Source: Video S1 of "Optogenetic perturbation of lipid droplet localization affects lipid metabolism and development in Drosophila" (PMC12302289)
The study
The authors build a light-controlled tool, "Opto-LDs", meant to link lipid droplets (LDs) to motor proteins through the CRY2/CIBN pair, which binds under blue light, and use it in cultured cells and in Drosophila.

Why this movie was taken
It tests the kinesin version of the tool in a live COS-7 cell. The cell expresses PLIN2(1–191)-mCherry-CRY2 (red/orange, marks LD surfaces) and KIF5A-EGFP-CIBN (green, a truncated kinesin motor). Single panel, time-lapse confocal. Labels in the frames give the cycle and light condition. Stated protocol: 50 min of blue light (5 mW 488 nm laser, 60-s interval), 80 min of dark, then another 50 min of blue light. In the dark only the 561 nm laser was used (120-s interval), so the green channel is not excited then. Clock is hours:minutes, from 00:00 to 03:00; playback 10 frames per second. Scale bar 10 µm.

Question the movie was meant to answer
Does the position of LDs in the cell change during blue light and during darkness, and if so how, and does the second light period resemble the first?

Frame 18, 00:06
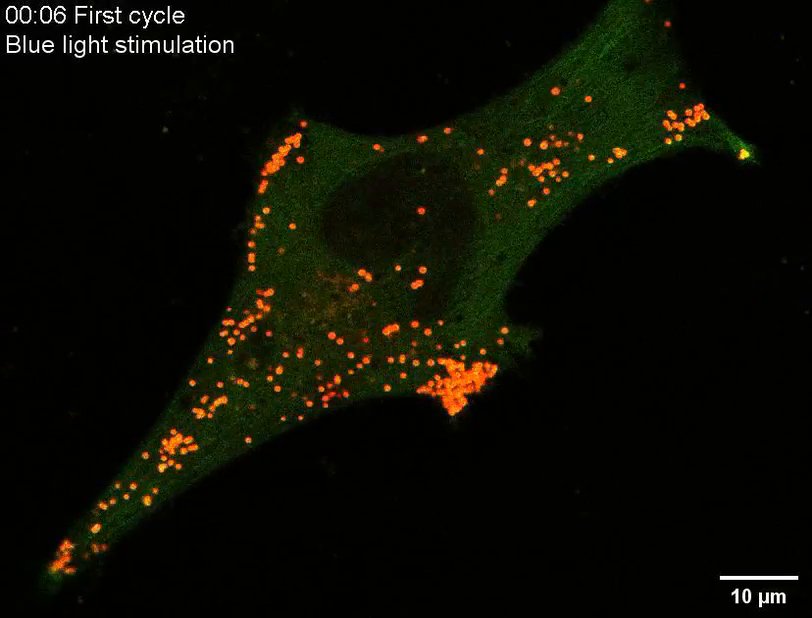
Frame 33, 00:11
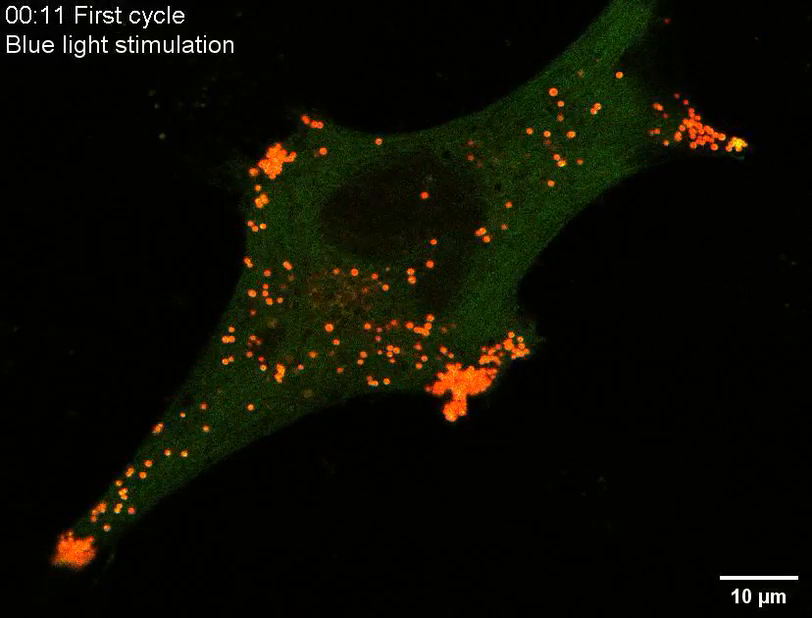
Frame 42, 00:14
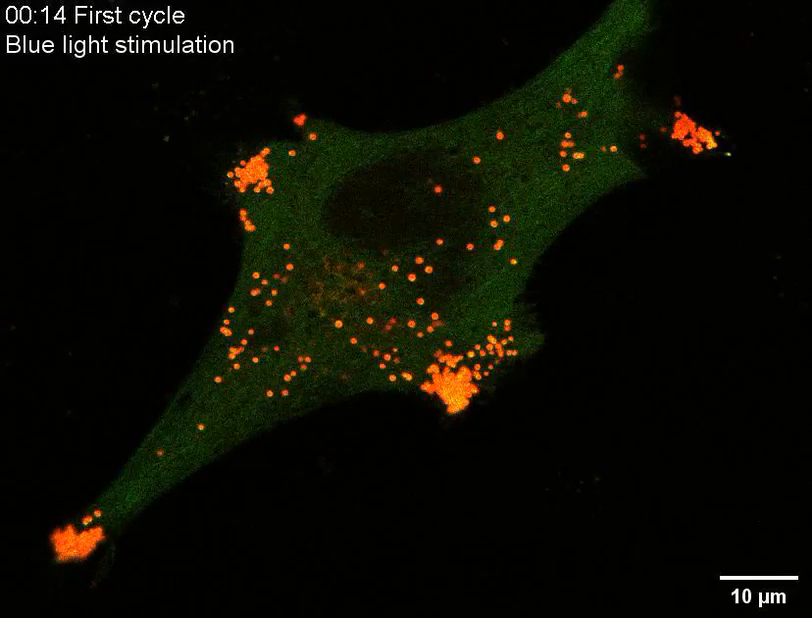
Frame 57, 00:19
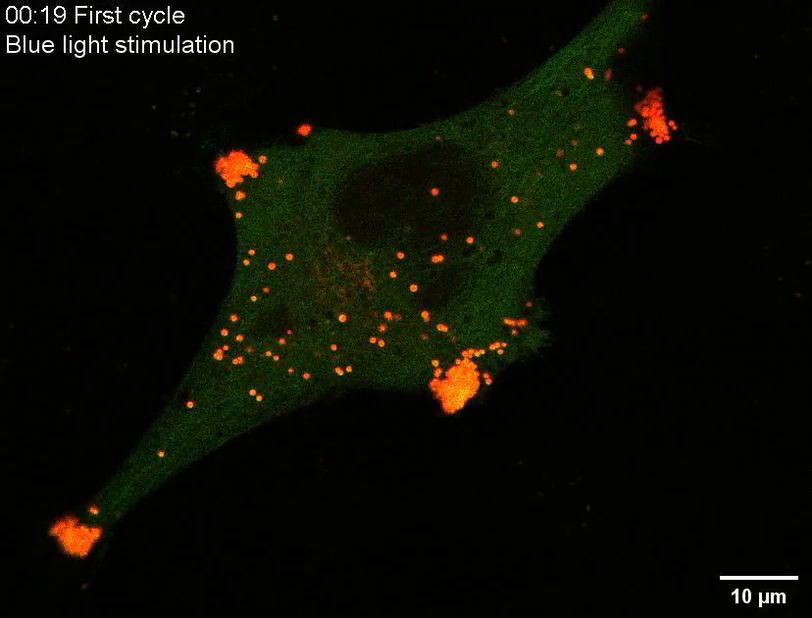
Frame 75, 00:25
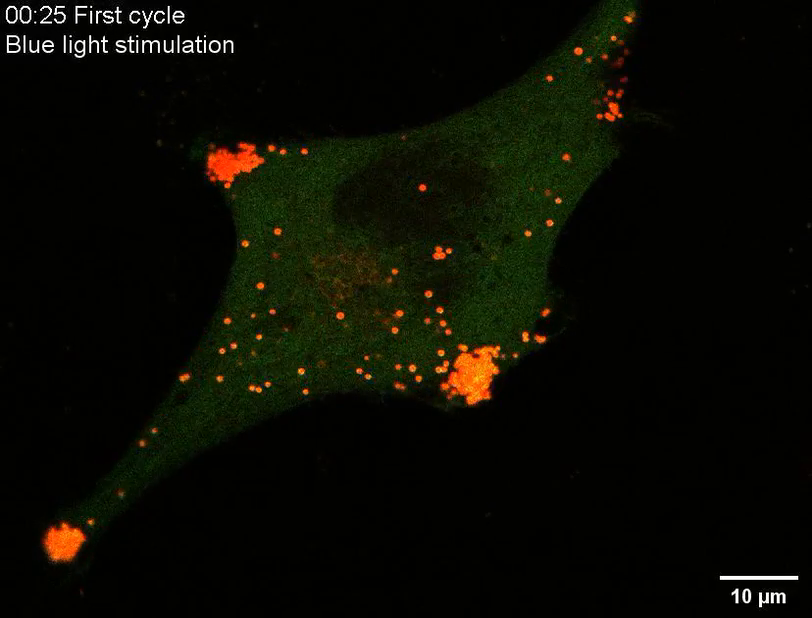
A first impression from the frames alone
Edges tend to retract after droplets pile up there, and the long arm re-extends in darkness: cargo load may feed back on cell shape. The notes treat edge remodelling as something droplets follow, but the order often runs the other way. In the frames, droplets fill the side corner by 00:11, its cytoplasm then thins and it retracts by 00:14-00:19. The ruffles next to the main mass fade as that mass compacts. The corner beside the nucleus retracts after its ball forms, and the long-arm tip narrows and draws back while loaded. In darkness the long arm grows well past its store. In the second light period the loaded corner on the opposite flank retracts around 02:33-02:37. Other work links kinesin-1 and microtubules to adhesion disassembly, so a jam of motors and droplets at plus ends might destabilise adhesions or block membrane delivery. This is inference. Ordinary motility or blue-light stress could give the same order, and the protrusion that appears at the corner around 00:40 is a partial counterexample.

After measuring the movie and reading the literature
Some droplet-loaded cell corners retract, cause untested
In one filmed cell, 4 of 7 corners that filled with light-driven lipid droplets later drew back by over 5 µm, but three of those four had grown outward while filling, the heaviest-loaded edge did not retract, and whether the droplets cause any of it was not testable here.

Tests first. The causal claim needs illuminated motor-only controls, several cells and adhesion imaging; none was available. Tests that could be run, for dose, repeat and time order, came out mostly against it.

What is seen: in one cell, 4 of 7 droplet-loaded edge episodes later retracted by more than 5 µm, one is ambiguous and two did not. The cleanest is the side corner: loaded from about 6 min, still until about 12 min, then about 14 µm lost by 24 min. Even there the adjacent droplet-free edge thinned first. The other three retracting sites (left corner, right flank, upper-left) had protruded while loading and re-grew afterwards, the left corner with its droplets aboard.

Against a load effect: the largest mass sat under an edge that did not retract (12.1 to 14.2 µm). The long arm narrowed in the first light period and lengthened from 66 to about 75 µm in darkness, measured from the nucleus because the field jumped; but most of its store was still there, and reloading neither shortened nor narrowed it. In a second kinesin cell the front pulled back about 2 µm as loading began, then held under a growing pile.

For a load effect: 6 of 12 retraction events were preloaded, more than the loaded share of the edge; loaded sharp edges moved inward more than unloaded ones. Correlations are weak. In the first light period about -0.1, vanishing with corner sharpness removed; in the second -0.2, partly surviving that control (-0.16), but equal at zero and +3 min lag, nearly as strong at -3, and positive at +10. An injected effect was recovered in light but not in darkness, so dark correlations say nothing.

I therefore infer, at about 60%, that droplets are delivered to corners and corners are where cells turn over; a lightly loaded corner also cycled. That too lacks its direct test. Blue light is the main rival: dynein-driven cells, with droplets near the nucleus, drew apart in both light periods and little across the dark. Yet the main cell did not shrink in the second light period and a motor-free cell kept its area.

Fig. 1D of the paper shows the corner disappearing, without comment; the passages read do not discuss shape (25, 36). The nearest opened paper, PMC13703789, finds kinesin-driven peripheral lysosomes give fewer protrusions but larger adhesions, unlike the proposed destabilisation. What remains new is a sequence in one cell, without a shown cause.

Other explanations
1. Load destabilises the edge (reader's view), about 12%. For: side corner; the 4/7 and 6/12 counts; arm narrows in light 1, lengthens and widens in the dark. Against: no dose effect (largest load static), no repeat on reloading the arm, left corner re-grows loaded, dark lengthening with the store still there, no lead in light 2, mmc9.
2. Blue light itself, about 18%. For: area falls in light 1 and rises in the dark; in mmc3 the gap between cells grew 211 > 448 and 498 > 709 µm2 in light (frames 1-81, 221-325) but only about 448 > 484 across the dark (window fixed, possible field shift); blue light changes PC3 motility by intensity (PMC8718804). Against: no area fall in light 2; mmc8 2832 > 2886 µm2 in about 28 min of light.
3. Recruited motor rather than droplets alters tips, about 5%. Motor-bright tips at frames 12-18 precede most droplets. Not separable here.
4. Artefact, about 5%. Field jumps would fake arm movement; nucleus-referenced lengths and the green frame at 02:11 (tip 73.3 µm) argue against it. Dark outlines rest on weak red haze.

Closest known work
Nearest opened: PMC13703789. KIF1A overexpression drives lysosomes outward in HeLa cells: rounder, fewer protrusions, larger and more focal adhesions, unchanged area. Same: forced outward cargo linked to edge behaviour. Differs: lysosomes, chronic overexpression, and stronger rather than weaker adhesion. Left as new: only a minute-scale sequence of droplet arrival then retraction at 4 of 7 corner-episodes in one cell, cause untested.
PMC8718804 (opened): blue light raises or lowers PC3 motility by intensity.
PMC11217342 (abstract only, 29): optogenetic KANK1-talin linkage makes an adhesion slide and disassemble; no cargo.
PMC6890775 (abstract only, 35): 473 nm light retracts neurites.
Six title/abstract searches found no paper on droplet load causing edge retraction.

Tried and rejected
Dark lag correlation: dropped, injected control not recovered. Lab-frame arm length across light/dark changes: rejected, field jumps (10). Frame 269 gave a false mask (area 44 µm2), excluded from the correlations. Event counting: 12 events, too few, and the detector splits or misses parts of long retractions. mmc9 right pile cut by the frame. Nuclear area falls in light 1 partly from thresholding, so nucleus-referenced lengths are good only to a few µm (inference). Not runnable with the files given: a CRY2-less KIF5A control movie, adhesion or actin imaging, several cells. No tool calls remained at revision; counts were re-read from earlier outputs.

